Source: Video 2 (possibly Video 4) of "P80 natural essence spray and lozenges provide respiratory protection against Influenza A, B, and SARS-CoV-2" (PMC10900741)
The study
The authors grow normal human bronchial epithelial cells at an air-liquid interface into differentiated airway epithelium. They test P80, a longan (Dimocarpus longan) extract, as a spray or dissolved lozenges applied before infection with SARS-CoV-2 or influenza viruses. Controls check what the spray itself does to the tissue.

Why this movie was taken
It belongs to these controls on mucociliary clearance, assessed by the movement of fluorescently labelled beads. The culture was sprayed with either D-PBS (control; Video 2) or 1% P80 (Video 4); the file does not settle which. It is a single panel of live imaging on an Operetta CLS system. The grey image is probably the bead channel. Coloured outlines, lines and arrows are overlays from tracking in Harmony software; the meaning of individual colours is not stated. 61 frames; frame interval, magnification and scale are not given.

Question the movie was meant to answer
How do beads move over the epithelium, in which directions and how far, and does this differ across the field or over time?

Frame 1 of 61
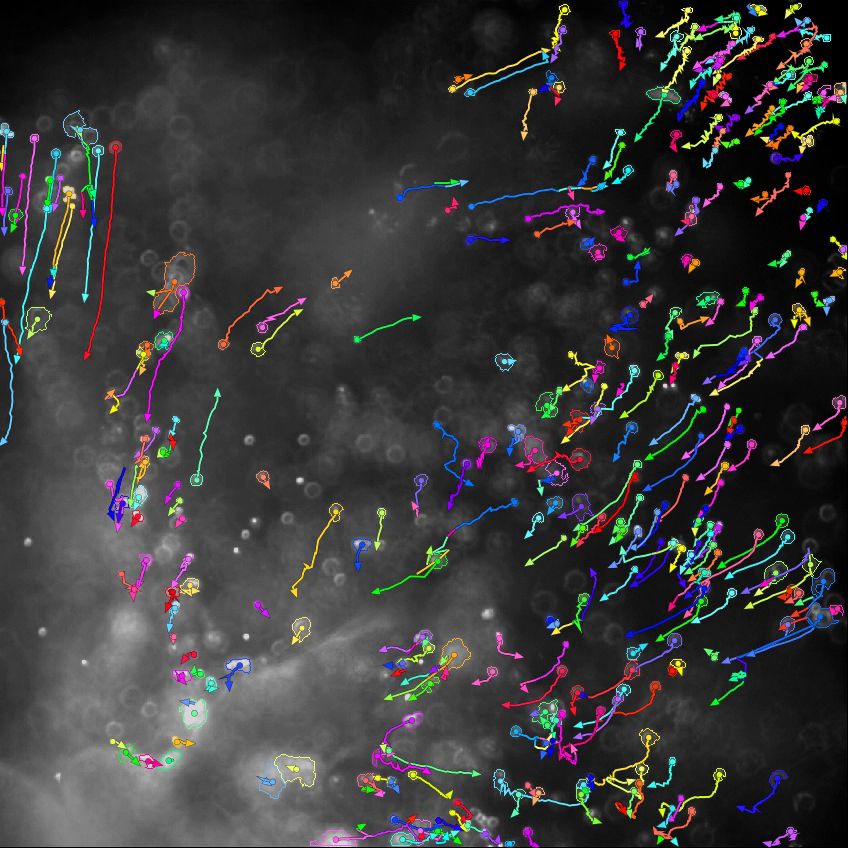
This is a reconstituted human airway lining: basal, secretory and multiciliated cells beneath a thin watery layer topped by mucus. Multiciliated cells beat with a fast effective stroke and a slower recovery stroke, driven by dynein sliding axonemal microtubules, and so push the overlying fluid and mucus along. In the airway this carries trapped particles out; in other bronchial cultures it often forms local streams or swirls [PMC5799192]. No cilia are resolved here, so the beads report their work indirectly, and the test is whether the spray leaves that transport intact.

The epithelium is not a flat sheet in this field. The companion brightfield and nuclear view shows lobed, folded tissue where the haze is brightest, beside the lower end of the edge streams, and another fold where those streams begin; most of the rest shows fluid with beads and no cells in focus.

The software seems to have drawn paths ahead of time, since most outlined beads sit at the tail of their arrows, so the paths forecast motion that this single frame cannot itself show. They predict patchwork transport: neighbouring beads in the densely tracked region share one slanting course, a stream at the opposite edge runs nearly parallel to that edge, and a few paths between them point the other way, hinting at a circulation. Short, kinked paths beside long ones suggest weak ciliary drive or mucus tethering. Ring-shaped beads are probably out of focus, at other heights in the fluid.

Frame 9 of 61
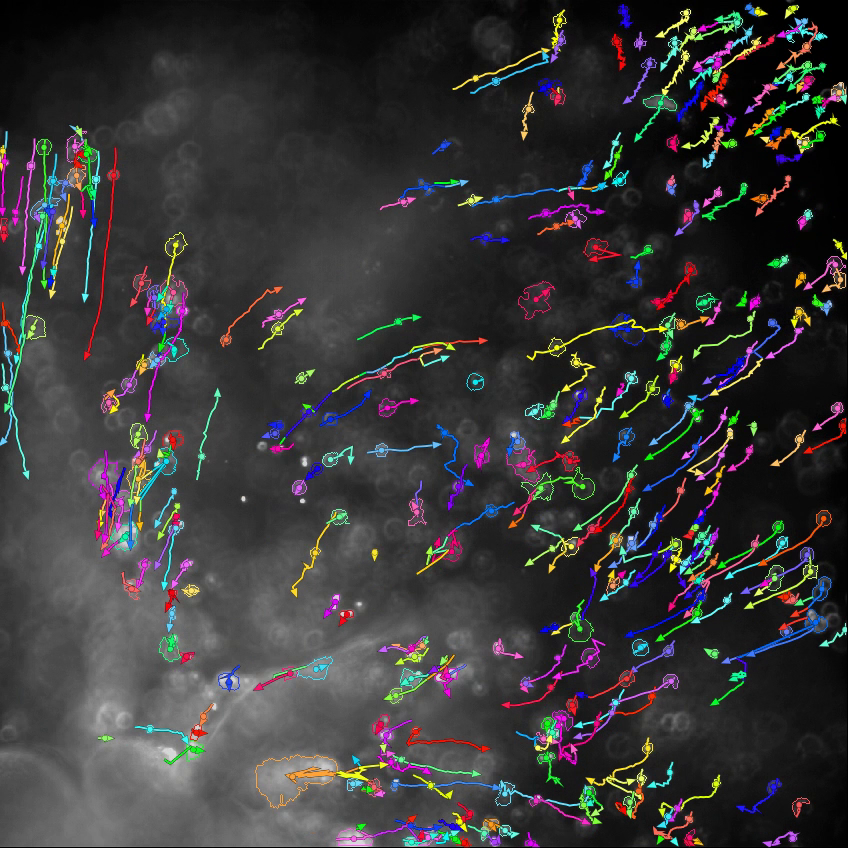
The epithelium is driving transport in local streams rather than one shared current. Beads advance along their predicted paths, so the arrows do give direction of travel. Beads in the edge stream keep running parallel to that edge, yet just inside it one bead goes the opposite way, and beads in the upper centre head toward the densely tracked region, whose own beads creep the other way. Such opposed neighbours fit a local circulation, or patches of multiciliated cells with differently oriented beat; flow at different depths could also explain it.

Speed varies too. Several central beads cover long stretches, one completing its path, while most beads in the dense region barely advance despite sharing a course. Cilia there are probably pushing slower or more viscous mucus, though weak coupling to the bead layer is possible. Several small, sharp beads change position without lasting tracks, so tracking may miss some movers.

The tissue itself is moving as well. The companion brightfield view shows the folded piece of epithelium in the haze gliding away from the edge stream, about as fast as the lowest beads beside it; the large, zigzagging outline is a bead-laden patch on that fold. Either fluid flow pushes the fold along or, as a guess, its own cilia row it.

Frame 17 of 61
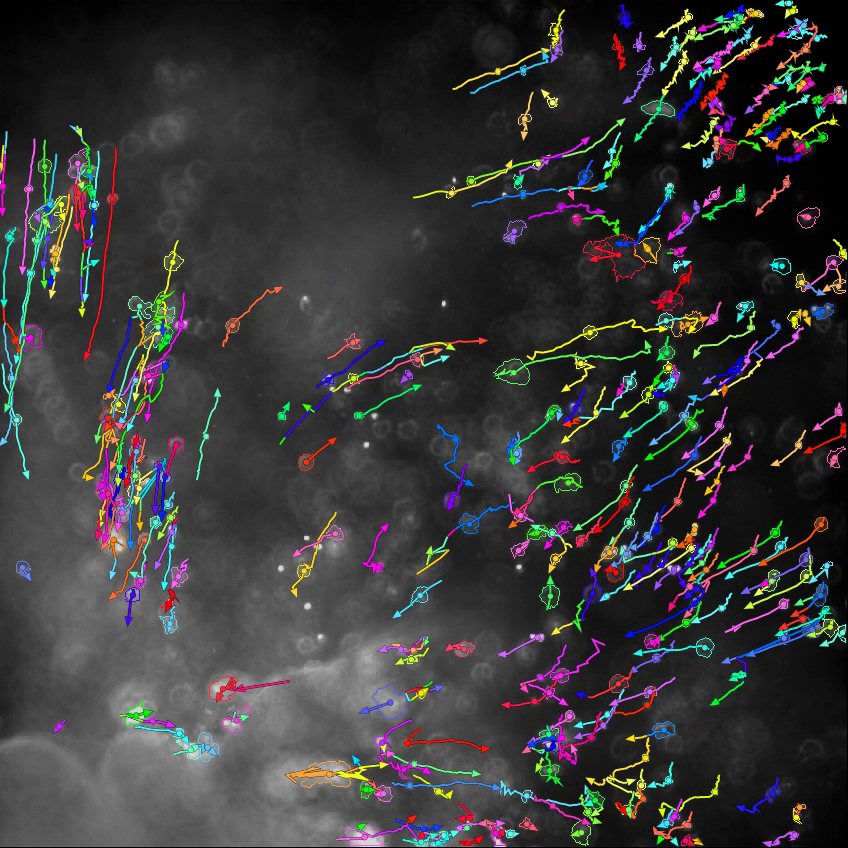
The epithelium keeps the same transport pattern over this interval, so the opposed directions are persistent, as expected if multiciliated cells hold a fixed beat polarity under each patch. The inner of the two streams along the edge now reads as one nearly continuous lane, as newly tracked beads fill its gap; this is added sampling, not evidence of stronger beating. Just beside it, the bead travelling the opposite way is still advancing, slowly.

In the centre, one bead travels toward the dense region faster than that counter-moving bead and its track ends, while a newly tracked bead below it has a path pointing back the other way. This fits shear between neighbouring currents or a local swirl, though flow at different depths remains possible. Dense-region beads still only creep.

Small, sharp central beads appear at scattered new positions, mostly untracked. They may outrun the software's linking or pass through focus, so the tracked set could favour slow particles.

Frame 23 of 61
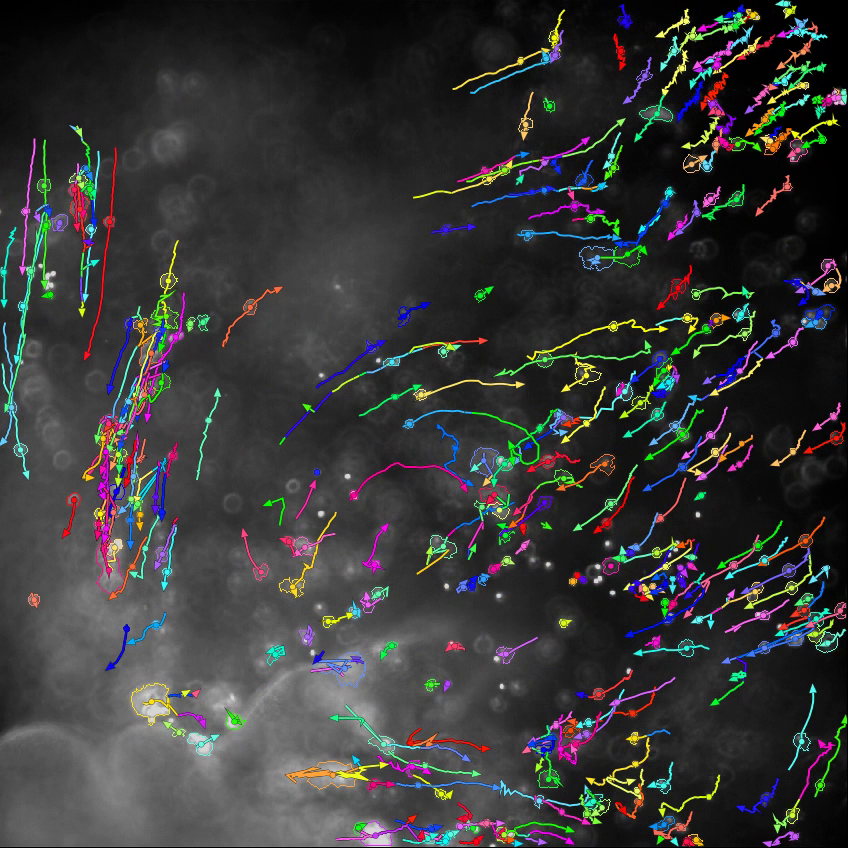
The ciliated culture is now moving its dense region much faster. Beads in the lower half and along the inner margin, which crept until frame 17, travel about seven times faster by frame 23, along the same course. The inner lane at the opposite edge roughly doubles its pace too, whereas the upper corner stays slow, so this is a local change in flow and not a shift of the whole field. Mucus that begins to slide as a sheet could explain it; a change in ciliary drive or in the fluid above is also possible.

The small, sharp beads gathering along the inner margin are the dense region's own beads, carried inward. They outrun the software's linking and so lose their outlines, while slow beads keep theirs. Around them, aligned tracks give way to short, jumbled ones, probably misassigned identities rather than lost ciliary coordination.

Elsewhere the opposed streams hold: central beads still advance toward the dense region, and at the far corner below it a newly tracked bead travels against the local course, suggesting a small return flow. Where the central and dense currents meet, newly drawn paths arc over and one hooks back. If beads follow them, this will strengthen the case for a swirl, but they have barely set out, and the hook may be a linking error.

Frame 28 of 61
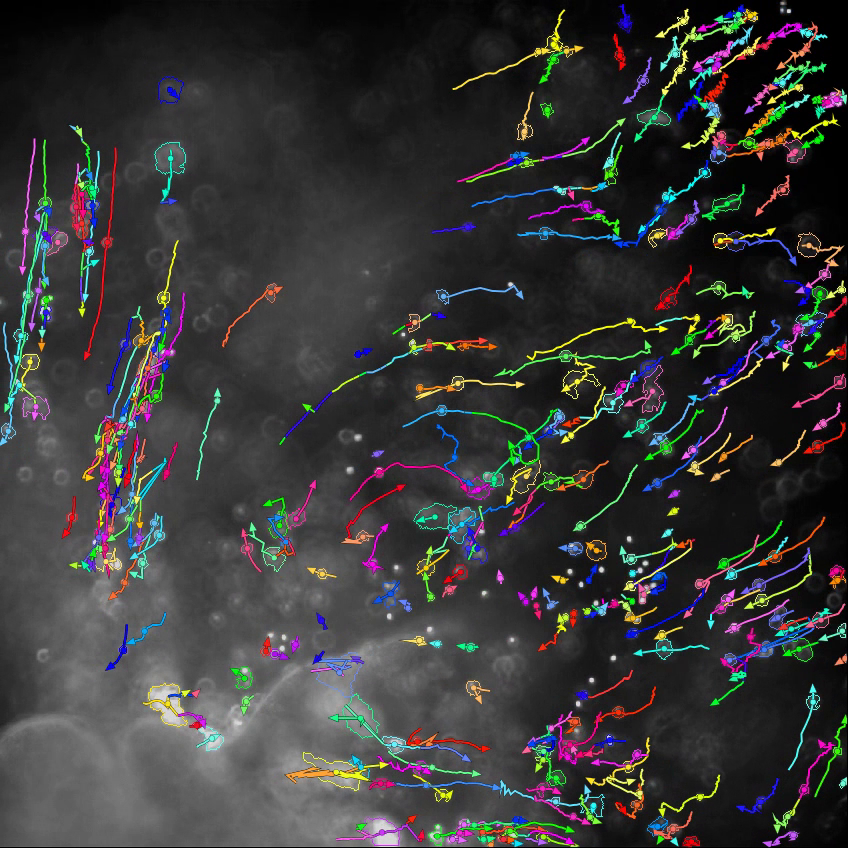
The ciliated culture keeps the fast current running through the lower dense region. Beads there and along its inner margin cover about as much ground as central beads, several times more than before the surge, while the upper corner still lags. They keep much of their arrangement as they go, and a pair of loose nucleated cells, seen in the companion view, drifts with them at a similar pace. Beads and cells moving together point to bulk flow or a sliding mucus sheet, not to beads escaping one by one.

One arched path that had barely begun is now being followed: its bead has risen along the near limb, turning toward the dense region. It has not reached the hook, so full circulation remains unproven. Because opposed currents cannot simply stop where they meet, fluid there must turn or change depth, and this bead probably shows the start of such a turn.

The far-corner patch below the dense region is firmer too, since two beads there now climb against the local course. The small, sharp beads still carry short, jumbled tracks, because they outrun the linking; their real transport is inward, toward the lower edge of the swirl.

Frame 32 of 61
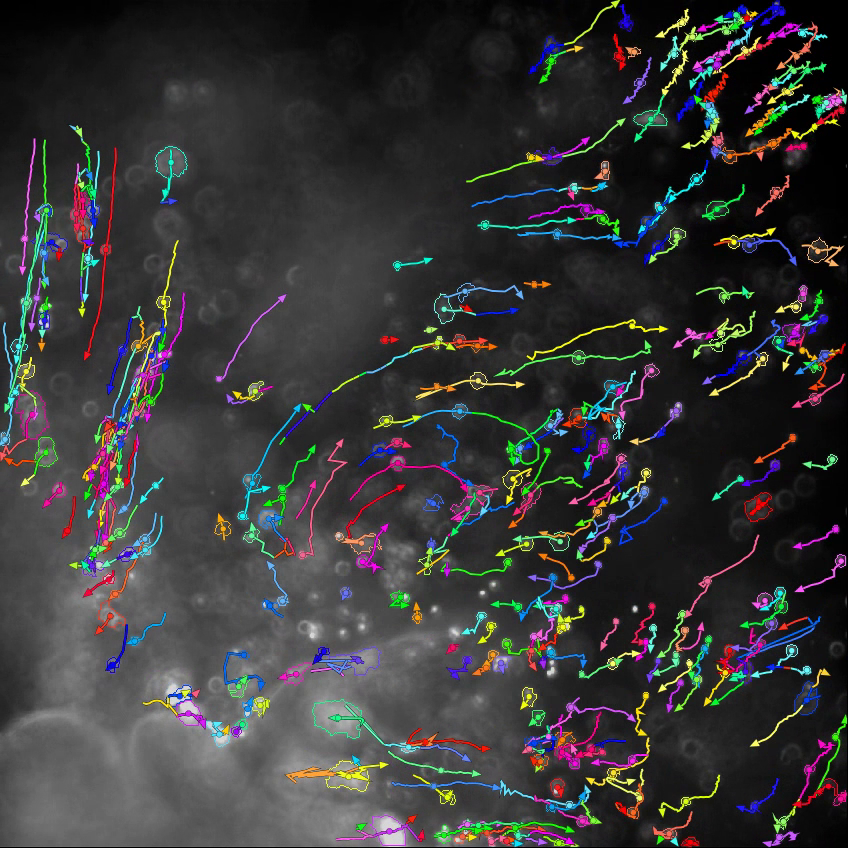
The surge through the lower dense region peaks in this interval. By frames 29–31 its beads move about ten times faster than at the start, sweeping along the rim of the folded tissue toward the bottom of the swirl, and the loose pair of cells goes with them. So many outrun the linking that bare sharp beads fill the region; by frame 32 they are slowing, and many new tracks begin together, mostly on the region's old course. The earlier jumble was therefore mislinking of fast beads rather than lost ciliary coordination. Meanwhile both edge lanes slow to about half their pace, so the culture redistributes its flow instead of speeding up everywhere. An abrupt slide of mucus is my best guess, but nothing here reports the cause.

The centre shows more of a clockwise swirl. On the near limb, where the fluid turns away from the edge stream's opposing flow, a newly tracked bead is climbing, and fresh paths beside it point the same way. The arched bead has reached about the crown of its path, still moving toward the dense region. On the far limb, new paths slant back down and a few bend toward the centre. These have barely begun, and I see no bead complete the circuit, so closure is still a forecast.

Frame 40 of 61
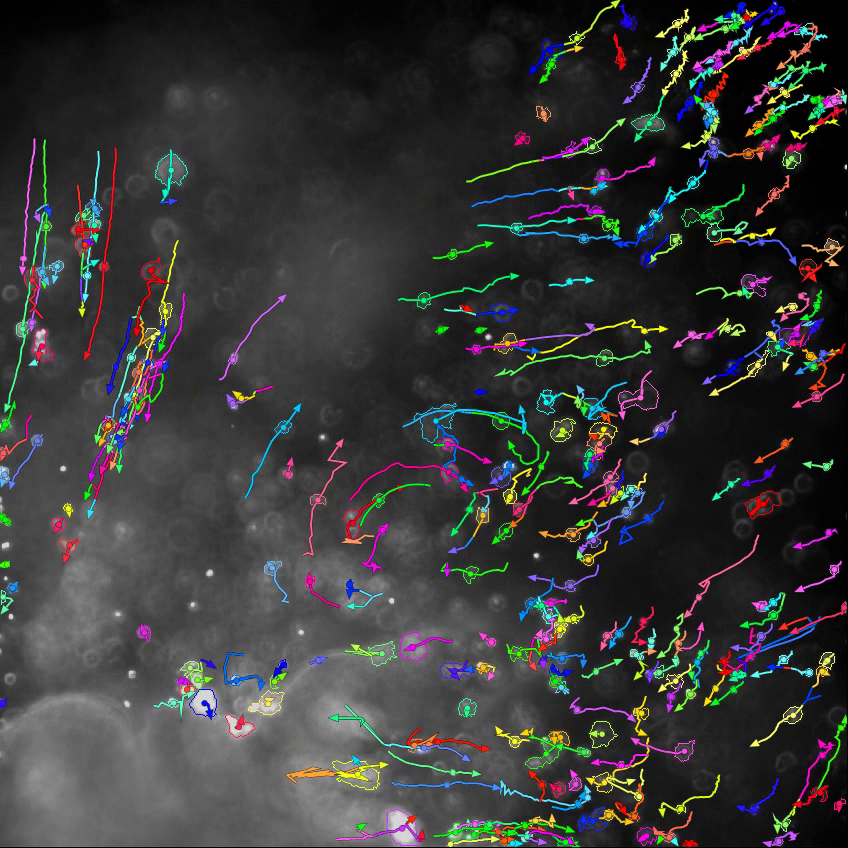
The surge has stopped: within two frames of frame 32 the lower dense region fell back to a slow drift, and the loose pair of cells halted with it. The edge lane, by contrast, is speeding up. By frame 40 its inner beads travel about twice as fast as at frame 32, and many tracks at its lower end are lost because sharp beads there outrun the linking, so these losses mark faster transport and not failing cilia. Flow in this culture thus comes in episodes that differ between neighbouring regions.

The central swirl shows all its sides, turning clockwise. The arched bead has passed its crown and begun descending the far limb, where several others slant downward. Below, beads drift back toward the edge stream, and one turns from that return flow to climb the near limb beside others already rising. The limbs now agree, so a closed circulation is much better supported, although I see no single bead complete it. Rotated beat directions in neighbouring multiciliated patches, shear against the opposing edge stream, or the moving folds of tissue around it could sustain it. Such a loop would stir mucus without clearing it.

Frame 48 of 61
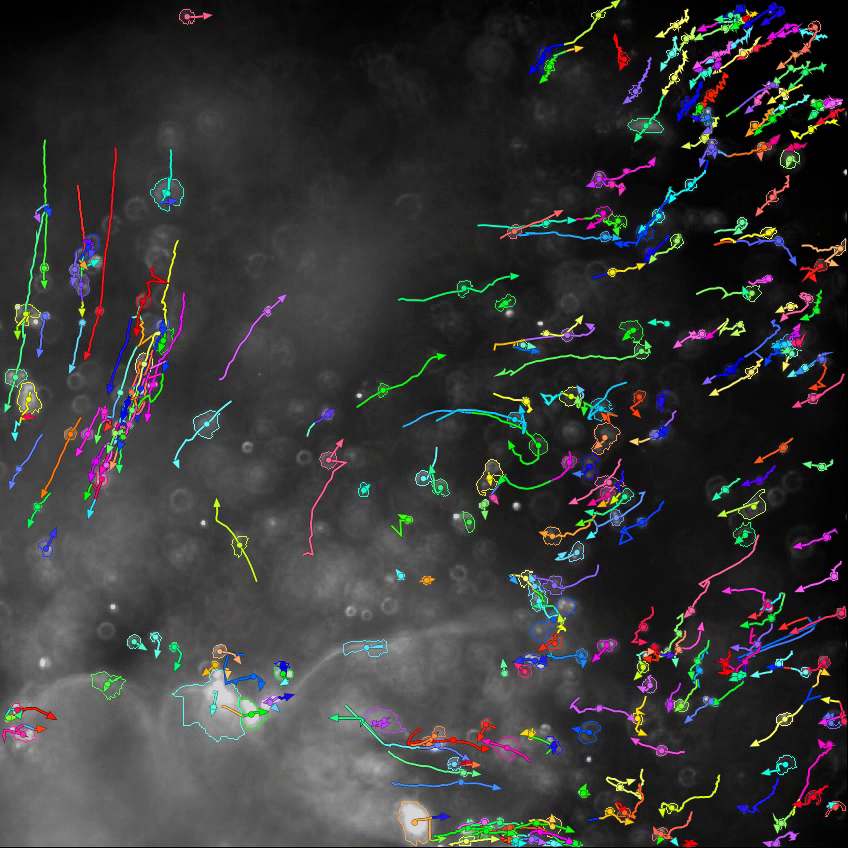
The edge stream now runs at its fastest so far. Beads in the outer lane travel more than twice as far per frame as in frames 28–40, and the inner lane stays well above its early pace, whereas the dense region has almost stalled. Tracks return along the stream's lower end on its old course, so direction held while speed changed. Such a change in speed without a change in direction fits fixed beat polarity under mucus or fluid that moves unevenly, though altered beating cannot be excluded.

The centre keeps turning clockwise. On the near limb, two beads climbed to the top of an inner arc before their tracks ended. Two more moved along a wider arch, one now rounding its far shoulder, while several descending beads finished their paths. These nested turns favour one rotating current over chance crossings, but the earlier arched bead's track stopped short of a full loop, so closure still rests on different beads.

The lower swirl holds few tracks, though ring-shaped beads remain visible; lost linking is likelier than failing cilia. Beside it, the haze's curved border has sharpened because it is the rim of the tissue lobes, which the companion view shows still advancing into the field. Toward the edge stream, one newly tracked bead heads down that stream's way, close to beads still rising, which marks the shear boundary.

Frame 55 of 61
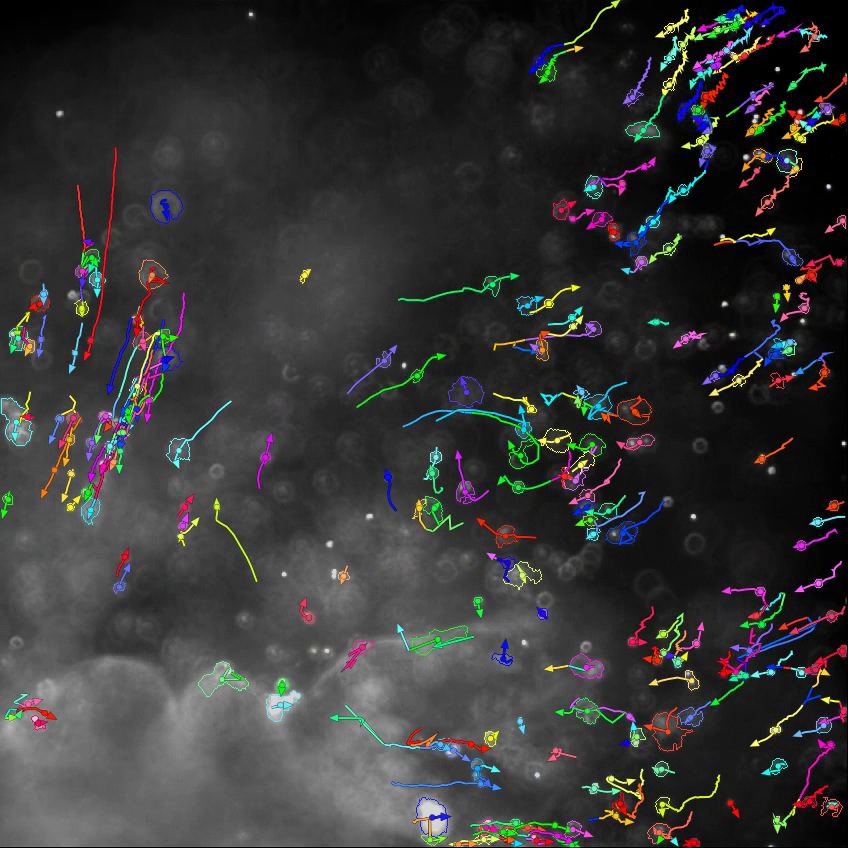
A second, smaller surge is starting in the dense region. The upper corner, which had only crept, now moves several times faster along its usual course, and sharp beads there begin to lose their outlines as they outrun the linking. Until now those beads had drifted about as slowly as the tissue beside them, so they were probably held in mucus on or near it and are now being released; this is a guess. The edge lanes are slowing from their fast phase.

The centre still turns clockwise. One bead's single track crosses the crown, reaches the far shoulder and curls back inward, but the curl is tight, much smaller than the swirl, so it shows a turn and not the whole loop. Others drift back beneath it, and one begins turning into the climb, so closure still rests on several beads together.

At the shear boundary, the bead heading down the edge stream's way has nearly finished its path, while a close neighbour has climbed the opposite way. Below the swirl, return flow runs toward the edge stream while the lowest beads move away from it. Those beads and the bright clump among them keep pace with the fold of tissue beside them, so they are probably stuck to it or its mucus, carried by the moving tissue rather than swept by a separate ciliary stream.

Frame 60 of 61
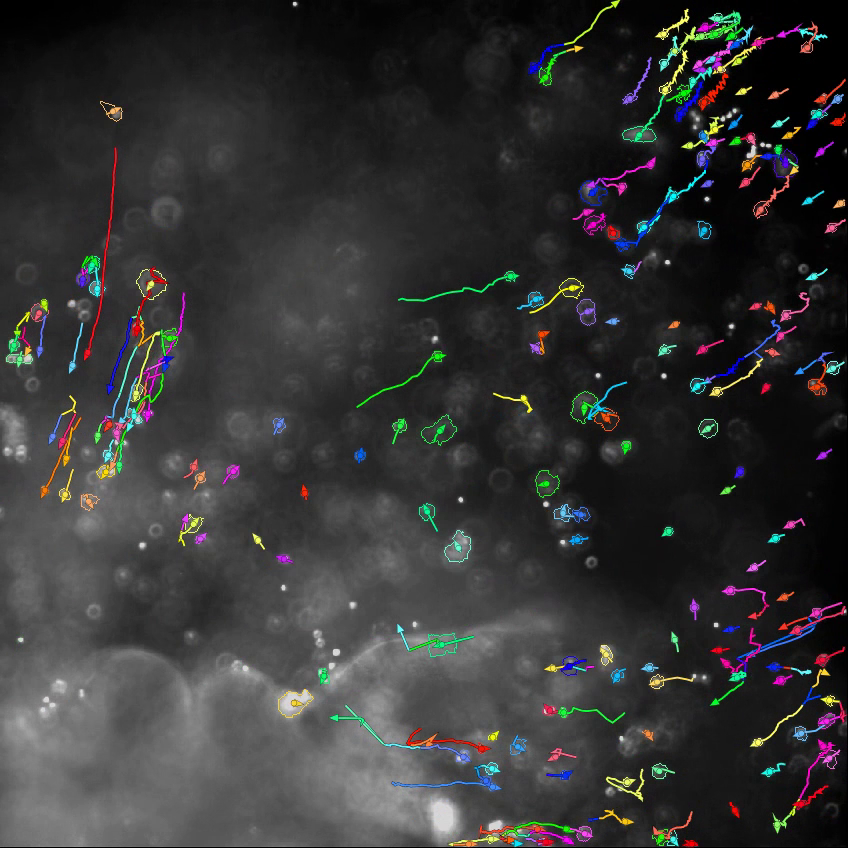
The second surge is under way in the dense region. Beads in its lower half and upper corner move several times faster than before frame 48, still along the region's usual course, peaking near frame 57 and then easing. The bare sharp beads there are again these fast movers, unlinked, so no change of focus is needed to explain them. The edge lanes have slowed to well under half their best pace, as they did at the peak of the first surge.

In the centre, freshly tracked beads still climb the near limb and descend the far one, so the clockwise swirl outlasts the beads that revealed it. The bead in the tight curl reached its hook before its track ended, and no bead completes the full swirl.

Most new paths are very short, across fast and slow areas alike. Paths are drawn ahead, so this probably reflects how little of the movie remains, along with failed linking of fast beads, and not failing cilia. The bright clumps below keep edging away from the edge stream with the fold of tissue that carries them, whose rim is the haze's crisp border. Stable local directions fit persistent ciliary drive with a fixed polarity, but the changing speeds and moving tissue mean the beads do not report beating alone.

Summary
Beads move through fluid and mucus above and between folds of reconstituted airway epithelium; multiciliated cells probably drive them, but no cilia are resolved. Paths are drawn ahead, so frame 1 forecasts motion that later frames confirm. Local directions persist: two lanes along one edge, a central current toward the densely tracked region, a slower current back from it, and a clockwise swirl where they meet, present from early frames and clearest from frames 28–40. Speed is not steady. In frames 18–32 the lower dense region surged to about ten times its early pace, then stopped within two frames; a smaller surge followed in frames 49–59, this time including the upper corner. The edge lanes sped up in frames 17–28, slowed by about half at the first surge's peak, ran fastest in frames 40–48 and slowed again. Sharp beads without outlines are mostly fast beads the linking lost. The companion brightfield and nuclear view shows that tissue folds drift too, one by about a sixth of the field's width.

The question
The movie answers much of it. Direction differs across the field: opposed streams in frames 9, 17 and 48, and the swirl in frames 32–55. Distance differs: between frames 1 and 48 one edge bead moved about five times as far as a clump in the upper dense corner, which barely outran the tissue beside it. Time matters: that edge bead covers similar distances over long intervals only because slow and fast phases cancel, its pace varying more than threefold. There is no general slowing. Tracking favours slow beads, so drawn paths understate fast transport, and real speeds cannot be given without scale and frame interval. In the other culture's paired movies the tissue stays still and about three quarters of the tracked beads hardly move, apart from one current toward a corner. The file order hints that the present culture is the P80 one, but does not settle it, and one field per treatment with moving tissue here cannot measure the extract's effect on clearance.

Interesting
1. A clockwise swirl sits between opposed streams (frames 1–60). In other bronchial cultures, swirls follow circular order of ciliary beat [PMC5799192]; moving folds could also shape this one. I am confident of the rotation, though no bead completes it, and unsure of the cause. High-speed imaging of beating, then basal-foot staining in the same field, would test this.

2. Transport comes in surges that start and stop while direction holds (frames 18–32 and 49–59). Beads and loose cells move together, so a mucus sheet may slip and catch; uneven fluid flow or altered beating could also do it. The surges are clear, the cause is not. Labelled mucus with simultaneous beat-frequency imaging, before and after washing, would separate these.

3. Tissue folds drift in different directions while beads stream past (frames 1–60), carrying the bright clumps and lowest beads. They may be pushed by flow or rowed by their own cilia; my confidence in the motion is high, in its cause low. Stopping ciliary beat reversibly while tracking folds and beads, with cilia stained afterwards, would tell.

